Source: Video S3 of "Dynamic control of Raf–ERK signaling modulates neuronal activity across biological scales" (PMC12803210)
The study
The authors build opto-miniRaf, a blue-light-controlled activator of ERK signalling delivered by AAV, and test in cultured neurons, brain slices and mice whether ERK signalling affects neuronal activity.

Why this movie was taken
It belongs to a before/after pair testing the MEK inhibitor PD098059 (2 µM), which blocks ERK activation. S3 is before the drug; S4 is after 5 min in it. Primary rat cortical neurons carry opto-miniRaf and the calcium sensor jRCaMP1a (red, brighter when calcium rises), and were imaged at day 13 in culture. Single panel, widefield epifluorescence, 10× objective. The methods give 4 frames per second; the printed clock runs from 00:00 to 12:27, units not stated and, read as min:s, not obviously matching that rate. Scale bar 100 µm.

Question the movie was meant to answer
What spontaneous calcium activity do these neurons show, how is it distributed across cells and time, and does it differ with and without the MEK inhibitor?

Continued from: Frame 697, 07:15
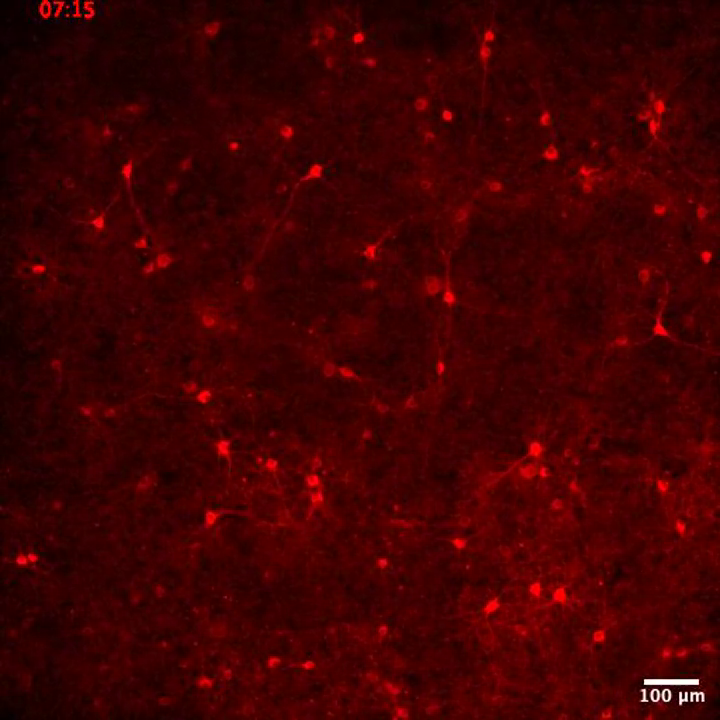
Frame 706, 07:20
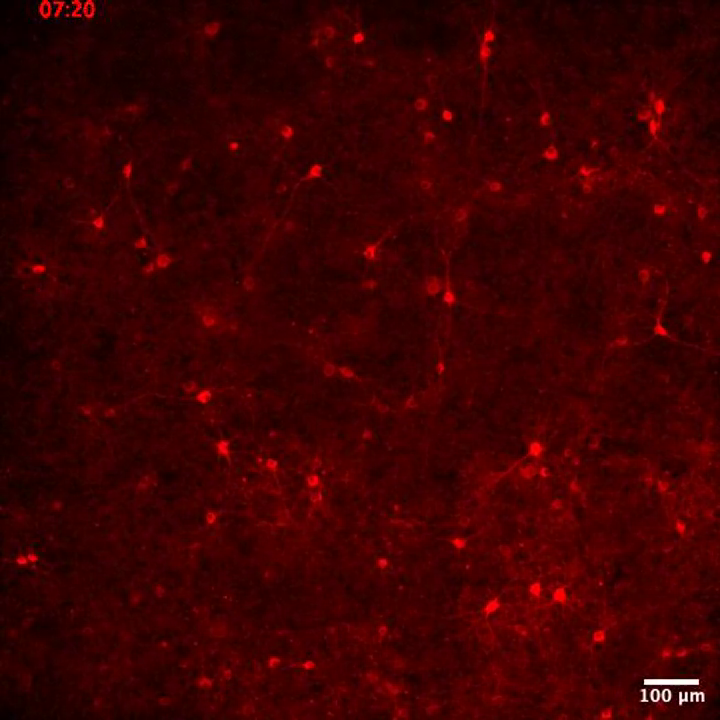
The ensemble has largely stopped spiking and is clearing calcium, making the sixth bout another brief one. Almost no participating neuron brightens beyond 07:16, so the 07:15 frame caught close to the peak as well as the onset.

Clearance again follows cell geometry. The soma below the star-shaped cell loses most of the signal from its long process by 07:16 while the soma stays bright, and the soma then dims to a ring by about 07:19. The lower stacked cell and the upper-left neuron's soma decline over a few clock units, and the long dendrites fade sooner. Extrusion and buffering probably act faster on the small volume of a neurite, while jRCaMP1a's slow calcium release stretches the somatic tail.

Small cells near the bottom edge and at the right fade too. The lower cell of the upper-edge pair goes the other way: it faded with the bout, then fires again alone near 07:20. The lower-right group stays steady, so bleaching or defocus is unlikely. The short gap since the fifth bout has not visibly prolonged this one.

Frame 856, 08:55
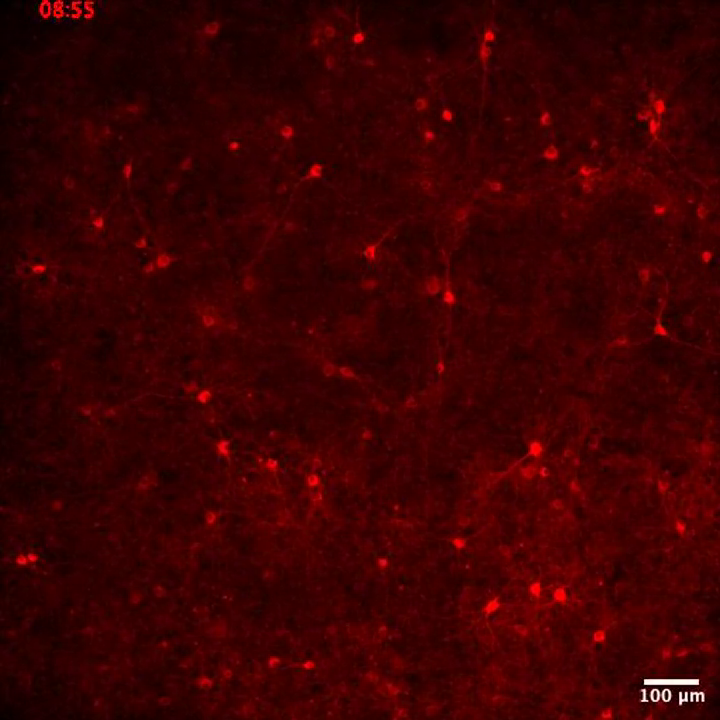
The ensemble fires three more times, near 07:25, 08:07 and 08:39, and is at rest by 08:55. The 07:25 bout comes only about 10 clock units after the last and recruits about a third as many sites. The lower stacked cell and the upper-left long-dendrite neuron respond almost fully, the soma below the star-shaped cell weakly, and the second upper-left neuron and star-shaped neuron not at all. This matches the small repeat at 03:59, so members probably differ in how fast their transmitter supply or excitability recovers.

The bouts at 08:07 and 08:39 follow longer gaps yet stay small, with about 19 and 13 sites. Time since the last bout therefore cannot be the only control; weaker drive or fewer ready members must matter too. Each lights the core cells and fades within about 5–10 clock units.

Other neurons fire alone. The lower cell of the upper-edge pair gives a large, long rise near 07:34, the lower-right neuron brightens along its dendrite near 08:30, and the small soma below the bright pair in the upper centre fires several times, the last near 08:55. ERK's role remains untested.

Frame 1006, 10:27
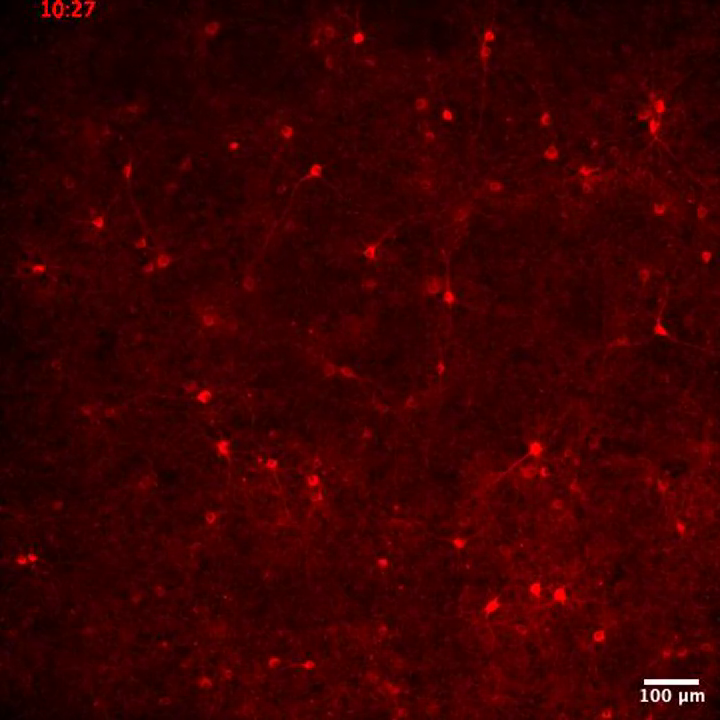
The ensemble fires three more times, near 09:21, 09:37 and 10:01, with a partial bout near 09:29 between the first two. Each is brief, and most cells are dim again within about 5–8 clock units. About 20–30 sites join each full bout, led by the lower stacked cell, the upper-left long-dendrite neuron, the soma below the star-shaped cell and cells at the bottom edge. At 09:29 only about ten sites respond. The upper-left neuron and the bottom-edge cells rise, but the lower stacked cell barely does, so it probably had not recovered from 09:21. The small soma above the upper-left pair misses 09:21 and fires at 09:38. Membership thus shifts from bout to bout, although some cells recur in nearly all.

The lower-right neuron fires apart from these bouts, brightening along its long dendrite near 09:06 and 10:11 with a slightly fuller soma. The small upper-centre soma also keeps firing, out of step with the ensemble.

This run of closely spaced, modest bouts contrasts with the earlier large, widely spaced ones. The network's readiness to ignite probably drifts on a scale of minutes; ERK's part in that remains untested.

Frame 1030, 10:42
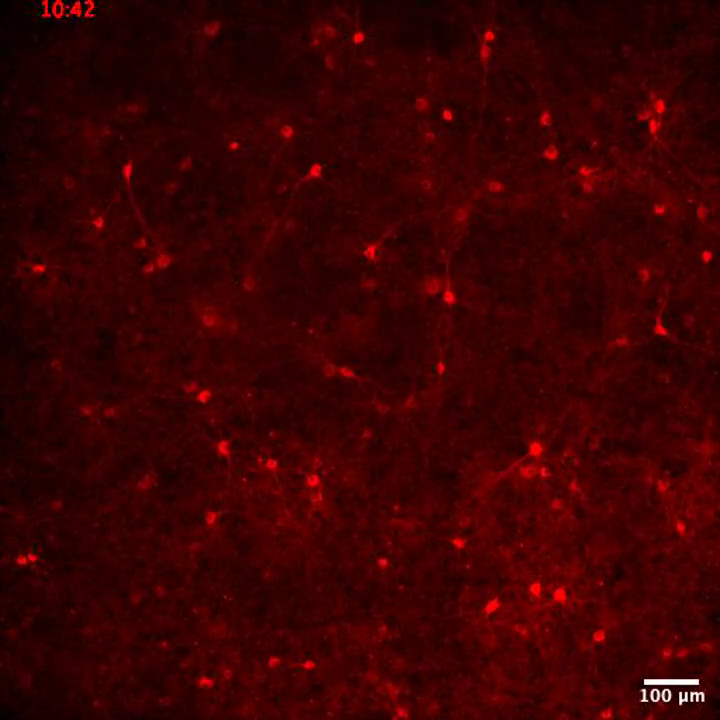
The ensemble fires its thirteenth clear bout, caught near onset, about 41 clock units after the last. The ensemble is at rest through 10:41, while a far-left soma fires alone near 10:35. By 10:42 jRCaMP1a rises in the upper-left neuron and along its long dendrite. The soma below the star-shaped cell fills in from its dim ring, and somata midway down the centre, near the bottom edge and at the far right brighten too. The bright soma above the star-shaped cell holds steady, so defocus is unlikely. The fully lit dendrite suggests an early phase, since thin processes faded first in earlier bouts.

Recruitment is broad, with about 45 sites joining, close to 07:15 and well above the recent bouts. It is uneven, though: the lower stacked cell has only begun to rise, the star-shaped neuron shows no clear change, and the lower soma's long process is only modestly lit. Members probably receive different amounts of synaptic drive in each bout. The lower-right neuron stays steady, again apart from the ensemble.

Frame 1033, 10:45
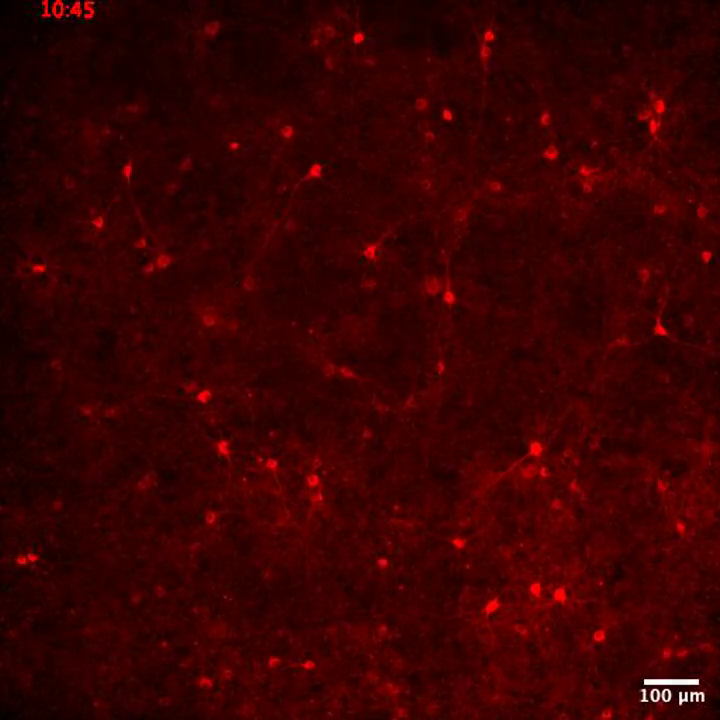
The ensemble begins clearing calcium from its thirteenth bout, although one member is still joining. The lower stacked cell, barely raised at 10:42, peaks near 10:44 and then falls, one sampling step behind the others. Weaker or later synaptic drive could delay its spikes, so recruitment within a bout is not perfectly simultaneous.

The upper-left neuron's long dendrite stays lit to 10:44 and has lost most of its signal by 10:45, while its soma remains bright, repeating the earlier dendrite-first decline. The soma below the star-shaped cell returns to a dim ring by 10:45, and the small bottom-edge somata fade too. The bright soma above the star-shaped cell and the lower-right somata hold steady, so a focus change is unlikely.

The small soma midway down the centre, below the bright neuron with an ascending process, also dims, as does one near the right edge, as expected after their shared rise. The star-shaped neuron shows no delayed rise, so it probably sat this bout out, unless its bright signal hides a small response. Membership therefore varies between bouts, perhaps because synaptic drive or recovery differs among cells.

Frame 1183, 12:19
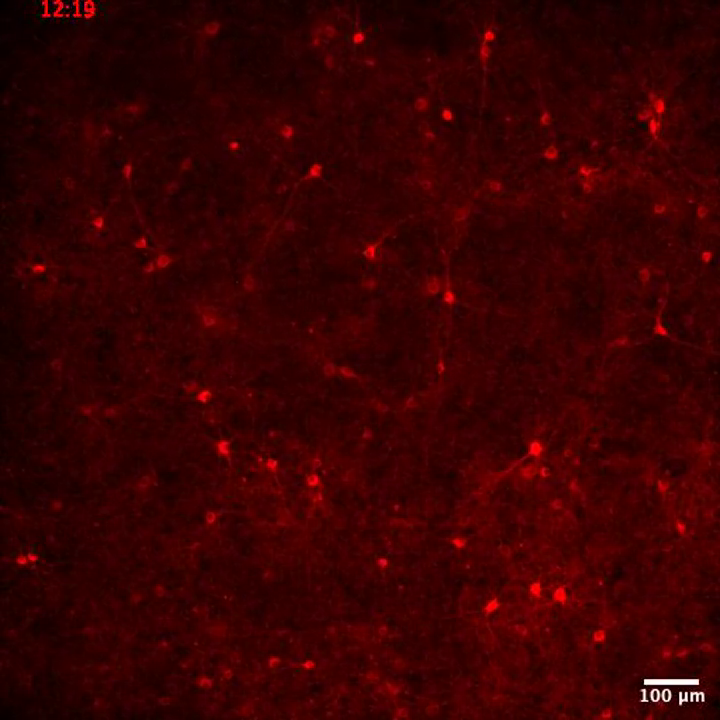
The ensemble finishes clearing calcium from the 10:42 bout, fires one small bout near 11:06, and then stays below ignition to the end of this interval. At 11:06 about 15 sites rise together, including the soma below the star-shaped cell, the upper-left long-dendrite neuron, the lower stacked cell and cells near the bottom edge, and most have faded within about 5–10 clock units. Near 11:31 a soma midway down the centre and a few other cells rise weakly, too few to count as a bout.

Single neurons stay active. The small soma near the bright upper-left pair fires strongly near 11:02, 11:35 and 12:16, rising by about half each time while the pair stays steady. The lower-right neuron brightens modestly along its long dendrite near 11:29, with a slight rise in its soma. These cells clearly keep their excitability, so the network's quiet is not a loss of spiking.

Fourteen clear bouts have now occurred, separated by about 10 to 85 clock units. Activity is irregular ignition of a partial ensemble over a background of private firing, probably shaped by variable synaptic drive and recovery. Whether reduced ERK signalling holds it at this level needs the paired recording.

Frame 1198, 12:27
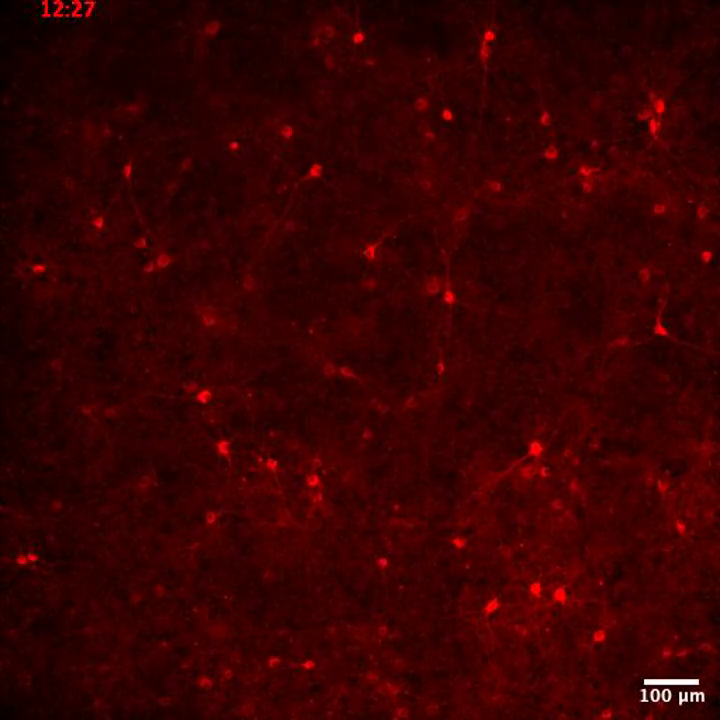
The ensemble fires a last, small bout near 12:21 and is fading as the recording ends. About 16 sites rise together. The upper-left long-dendrite neuron responds most, with smaller rises in the soma below the star-shaped cell, the lower stacked cell, the second upper-left neuron and cells at the bottom edge and far right. Most are near rest by 12:25, while the upper-left soma declines more slowly. The small soma near the bright upper-left pair is still clearing calcium from its own firing near 12:16 and does not join. The lower-right neuron and its dendrite hold steady.

This bout follows a pause of about 75 clock units yet is small, so a long rest does not guarantee wide recruitment. The core members still ignite together, showing that their connections work at the end as they did at the start.

The movie thus shows brief, irregular bouts in a scattered subset, with other neurons active separately. Recurrent excitation probably links ensemble members, but calcium signals cannot identify the connections. If this is the recording in PD098059, some synchrony survives MEK inhibition, and its effect must be judged against the same cells before the drug.

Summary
Cortical neurons at day 13 form a recurrent network in which spikes and synaptic input admit calcium, jRCaMP1a reports it, and pumps and exchangers then clear it. Up to 02:57 firing was mostly private to single cells, with one small partial event near 02:25. A scattered ensemble then fired together about fifteen times: near 02:59, 03:46, 03:59, 05:24, 06:46, 07:15, 07:25, 08:07, 08:39, 09:21, 09:37, 10:01, 10:42, 11:06 and 12:21. Gaps ranged from about 10 to 85 clock units. Each bout lit about 13 to 53 of some 350 bright spots (somata and neurite segments) across roughly a millimetre, and most cells were dim again within about 5 to 15 units. Recurrent excitation probably ignites the group, while inhibition, potassium currents or transmitter depletion may end each bout. Between bouts several neurons fired alone throughout, and about 40% of detected calcium rises fell outside the bouts. The whole field dimmed smoothly by about a quarter, as bleaching would do.

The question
This movie shows sparse, irregular, partial synchrony plus private firing. The 03:46, 06:46, 07:15 and 10:42 bouts show the widest recruitment; the early stretch shows private firing best. Bright, near-saturated cells could hide small rises, and because the clock units are uncertain I give counts, not rates. By file order this is more probably S4, in PD098059, than S3. Its partner shows the same field, and there the activity is far stronger. At the same positions calcium rises are about seven times as frequent, only 7% of positions are silent against 57% here, and the largest burst recruits about 77% of positions against 17%, including the lower-right group that hardly joins here. If the order is right, MEK inhibition was followed by a large loss of network synchrony without silencing individual cells. If it were reversed, the drug would have raised activity. The study's dark-incubation and K252a before/after pairs show no comparable drop, so a second recording alone need not quieten a culture, but one field without a vehicle control cannot prove that the drug caused the change.

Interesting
First, the ensemble shrinks when it refires quickly. The repeat at 03:59, 13 units after a bout of about 53 sites, lit about 23, and the one at 07:25, 10 units after about 49, lit about 17, while a 28-unit gap at 07:15 gave a full bout. Transmitter depletion or potassium currents may leave some members unready. Bouts at 08:39 and 12:21 were small despite longer rests, so recovery is only part of it. I am moderately sure; triggering paired bouts at set intervals while measuring synaptic currents would test this.

Second, thin processes lose signal before somata, clearly after 03:46, 07:15 and 10:42. Faster extrusion from their small volume is likely, but briefer calcium entry could look the same. I am fairly sure of the order, less of the cause. Faster dendritic imaging while slowing pumps or exchangers would help.

Third, if this is the drug recording, private firing survives while wide synchrony fades, which points to weaker coupling or recruitment rather than loss of spiking. An effect within minutes would more likely come from phosphorylation of existing channels or synaptic proteins than from gene expression, but this is a guess. A direct drug action is another possibility: a different MEK inhibitor, U0126, blocks neuronal potassium channels (PMC5995919). Vehicle, washout and a chemically unrelated MEK inhibitor, with synaptic recordings, would separate these.

